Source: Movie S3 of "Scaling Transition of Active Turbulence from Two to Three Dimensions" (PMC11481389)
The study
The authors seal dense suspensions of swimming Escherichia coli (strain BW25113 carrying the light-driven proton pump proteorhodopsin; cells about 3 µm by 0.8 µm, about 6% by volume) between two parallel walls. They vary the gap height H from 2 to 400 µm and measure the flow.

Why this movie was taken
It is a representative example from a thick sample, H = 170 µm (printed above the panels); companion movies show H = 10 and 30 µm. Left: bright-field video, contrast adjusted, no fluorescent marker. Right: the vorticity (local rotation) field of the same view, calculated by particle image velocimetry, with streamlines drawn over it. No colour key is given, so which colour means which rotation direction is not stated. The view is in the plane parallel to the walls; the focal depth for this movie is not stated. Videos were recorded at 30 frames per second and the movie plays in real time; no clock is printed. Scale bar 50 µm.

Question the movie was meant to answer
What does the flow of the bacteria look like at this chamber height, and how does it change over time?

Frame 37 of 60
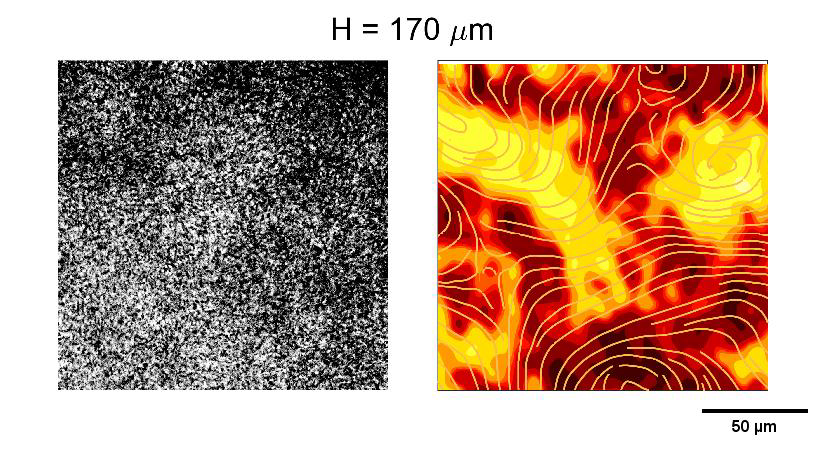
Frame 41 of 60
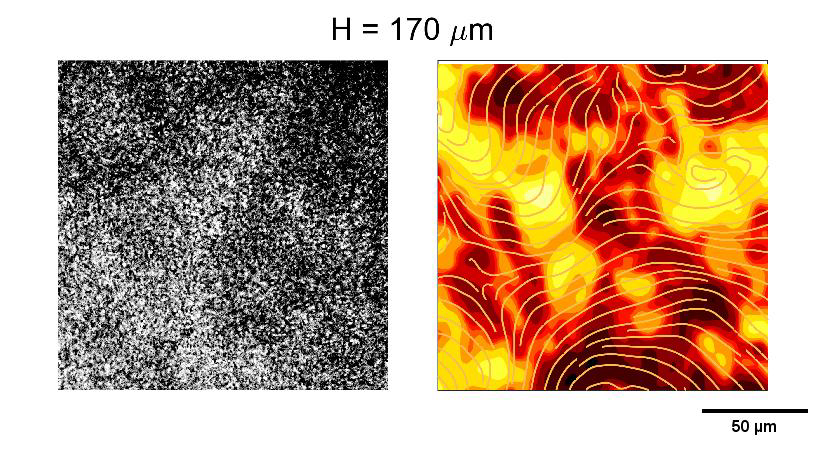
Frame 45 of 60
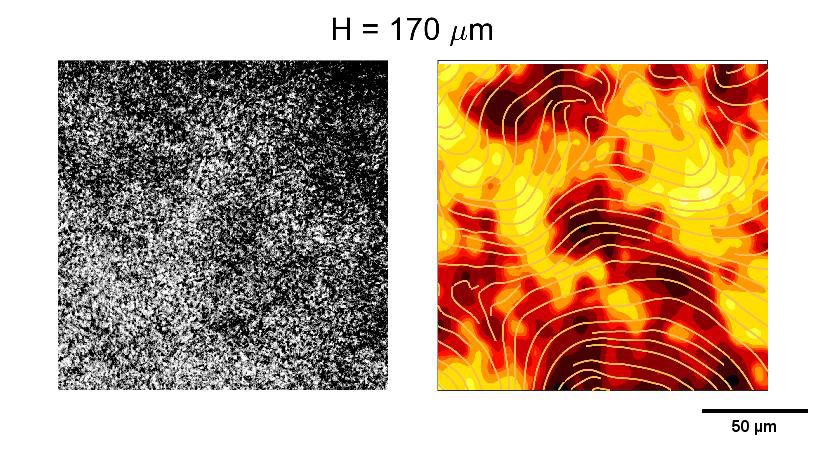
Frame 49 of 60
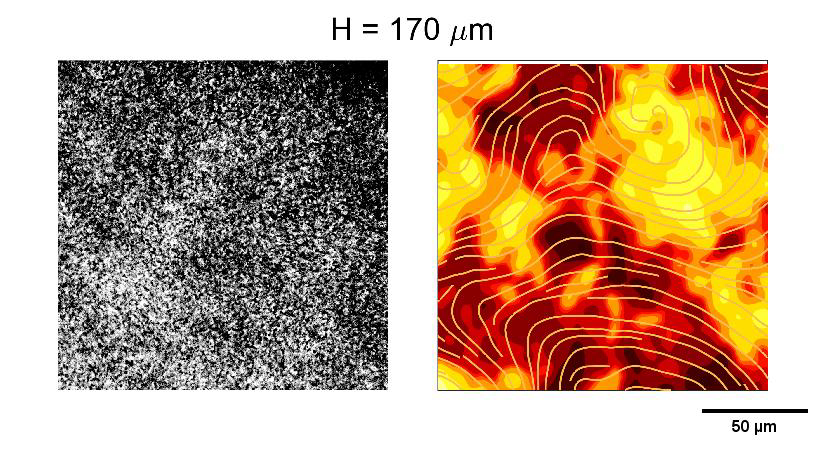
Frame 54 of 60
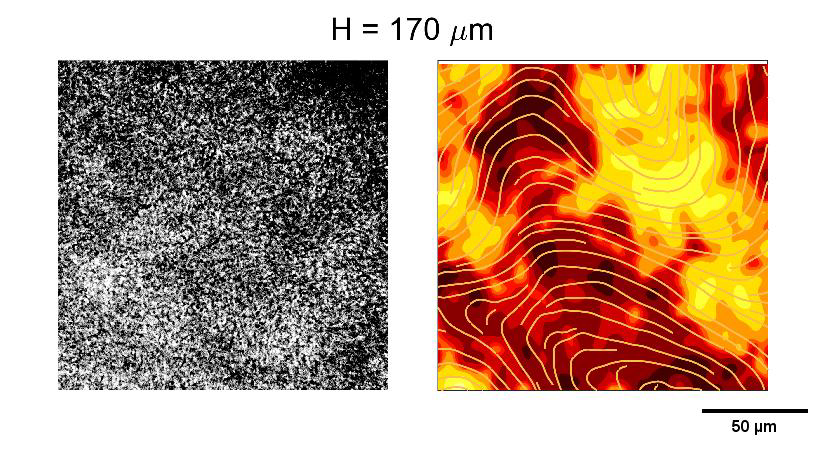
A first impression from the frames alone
The lower-edge vortex hardly moves while the view's net stream should carry it about 30 µm. Seen: the turning centre near the lower edge stays within roughly 10 µm along the stream direction from about frame 37 to 59, apart from intervals when it lies at or beyond the edge. Its rotation persists throughout. At 40-45 µm/s for about 0.7 s, the net stream would carry a passive pattern about 30 µm. The upper arched region also shifts little toward the far edge from frame 41 to 60. Other structures do drift with the stream. Inference: the stream may be the shared flank of slower, larger rolls rather than a background current, which questions my reading that one net stream carries all the vortices. Loop centres mark still fluid and shift when a uniform flow is added, so the vorticity patch is the better object to track. This is also the longest-lived vortex in the movie.

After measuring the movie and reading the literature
Vortex centre stays put; its swirl drifts
In one movie of a thick layer of swimming bacteria, the still point of a large swirl stays near one place for about three quarters of a second while much of the spinning pattern around it drifts with the flow, which is unsurprising when swirls are nearly as wide as the camera view.

The claim is that a vortex at the lower edge resists a stream that should carry it 30 µm. It rests on one vortex, cut by the image edge, in one movie. The decisive tests (a wider view, a second thick sample, flow in depth) cannot be run here.

I re-measured flow from the bright-field panel; it agrees with the printed vorticity (r 0.88). The still point does stay nearby, between x = 70 and 87 µm during frames 37-59, ending slightly upstream; removing a fixed image pattern leaves it there. The stream is about 42 µm/s leftward averaged over the view. But a turning centre is where fluid is nearly at rest, so comparing it with the view average proves little.

The vorticity is the better object. Over everything visible of the vortex, its centroid moved from about 95 to 67 µm, -33 to -44 µm/s, close to the first reader's own refutation test. That number depends on the crop, falling to about zero in the lowest strip, and some of it is merging. Over 0.2 s, following local flow predicts lower-region vorticity better than leaving it in place: 18 of 18 starts, but only 3 of 3 independent ones. Over 0.6 s the lowest strip says the opposite, 0 of 6: the broad envelope stays. A control that keeps the mean flow but scrambles positions does as well at 0.4-0.6 s, so whether local or common flow carries the pattern over those times is open.

That the stream is a flank of larger rolls is the likelier inference. It is a jet, and its mean direction turned by about 110 degrees in two seconds. The view mean holds 42% of flow energy here but 2-3% in the two thinner samples. Against it, the last frames show no reversed flow above the jet, and speeds exceed those plotted in the paper for a similar height; the 30 µm movie does too, without a stream. An added current is not excluded.

The paper makes the event ordinary. Vortices near H = 170 µm are about 100 µm across, and the velocity field remembers itself for 1-3 s, so a large swirl still present after 0.77 s is expected. Another paper reports 1-10 s. I found none that tracks a vortex against its mean flow, in a limited search. Cause is inferred, not tested. Verdict: a sound half-observation with a probable known explanation and low interest.

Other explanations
1. Successive vortices pass the same site and look like one: about 30% as a contributor. For: leftward streaks; strip peak jumps from x 64 to 117 µm between frames 49 and 52; merging at 45-49. Against: counterclockwise strength in the strip stays at 1.3-1.8 from frame 37.
2. Crop or tracking artefact of a cut-off vortex: about 15% alone, surely a contributor. For: centroid speed changes from -44 to +11 µm/s with strip and threshold; true centre outside the view at frames 43-47. Against: the slow point is found in independent bright-field PIV, also with fixed pattern removed.
3. A real background current added to the vortices: about 20%. For: all rows flow left in the last frames; high speeds for this preparation; translation by the view mean also improves the match (r 0.28 to 0.52). Against: direction turns about 110 degrees in 2 s; chamber is sealed.
4. Vortex pinned to a fixed object: about 4%. For: a fixed pattern exists in the image (interior correlation 0.21, lower part 0.40, 4% of variance v 1.7% expected by chance), source unknown. Against: removing it changes nothing, and patch vorticity drifts.

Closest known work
Nearest: PMC11481389 (source, opened): vortex size near chamber height and 1-3 s velocity memory already account for the event; no single-vortex tracking.
PMC9145994 (passages opened): 3D bacterial turbulence, correlation length 35-55 µm, flow correlation time 1-10 s, and a continuum equation with a term carrying velocity by local flow; same seconds-long memory, but statistical.
PMC11929451 (passages opened): persistent vortices held by well walls; here only the image edge is near.
PMC8463610 (title and abstract only): vortices held in an ordered lattice, different.
Left as new: only the description of one cut-off vortex, which supports no general claim.

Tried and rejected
First regional test favoured zero displacement in the lower strip, with a spike at exactly zero caused by the fixed panel border. Masking it reversed the result at 6 frames; the deepest strip still favours little displacement at 12-18 frames (true flow better in only 4/12 and 0/6 starts), and the 118-146 µm strip at 18 frames (0/6). Start frames overlap, so counts such as 18/18 are really about 3 independent cases. A control with point-reflected flow positions showed that local transport is specific at 6 frames but not at 12-18 frames in this window; my earlier wording was narrowed. Whole-panel pattern matching at 12 frames was noisy. Streak speeds after mean removal were dropped as biased. Tracer displacement (median 36 µm left) is not proof that the vortex moved, since fluid circulates through a stationary vortex.

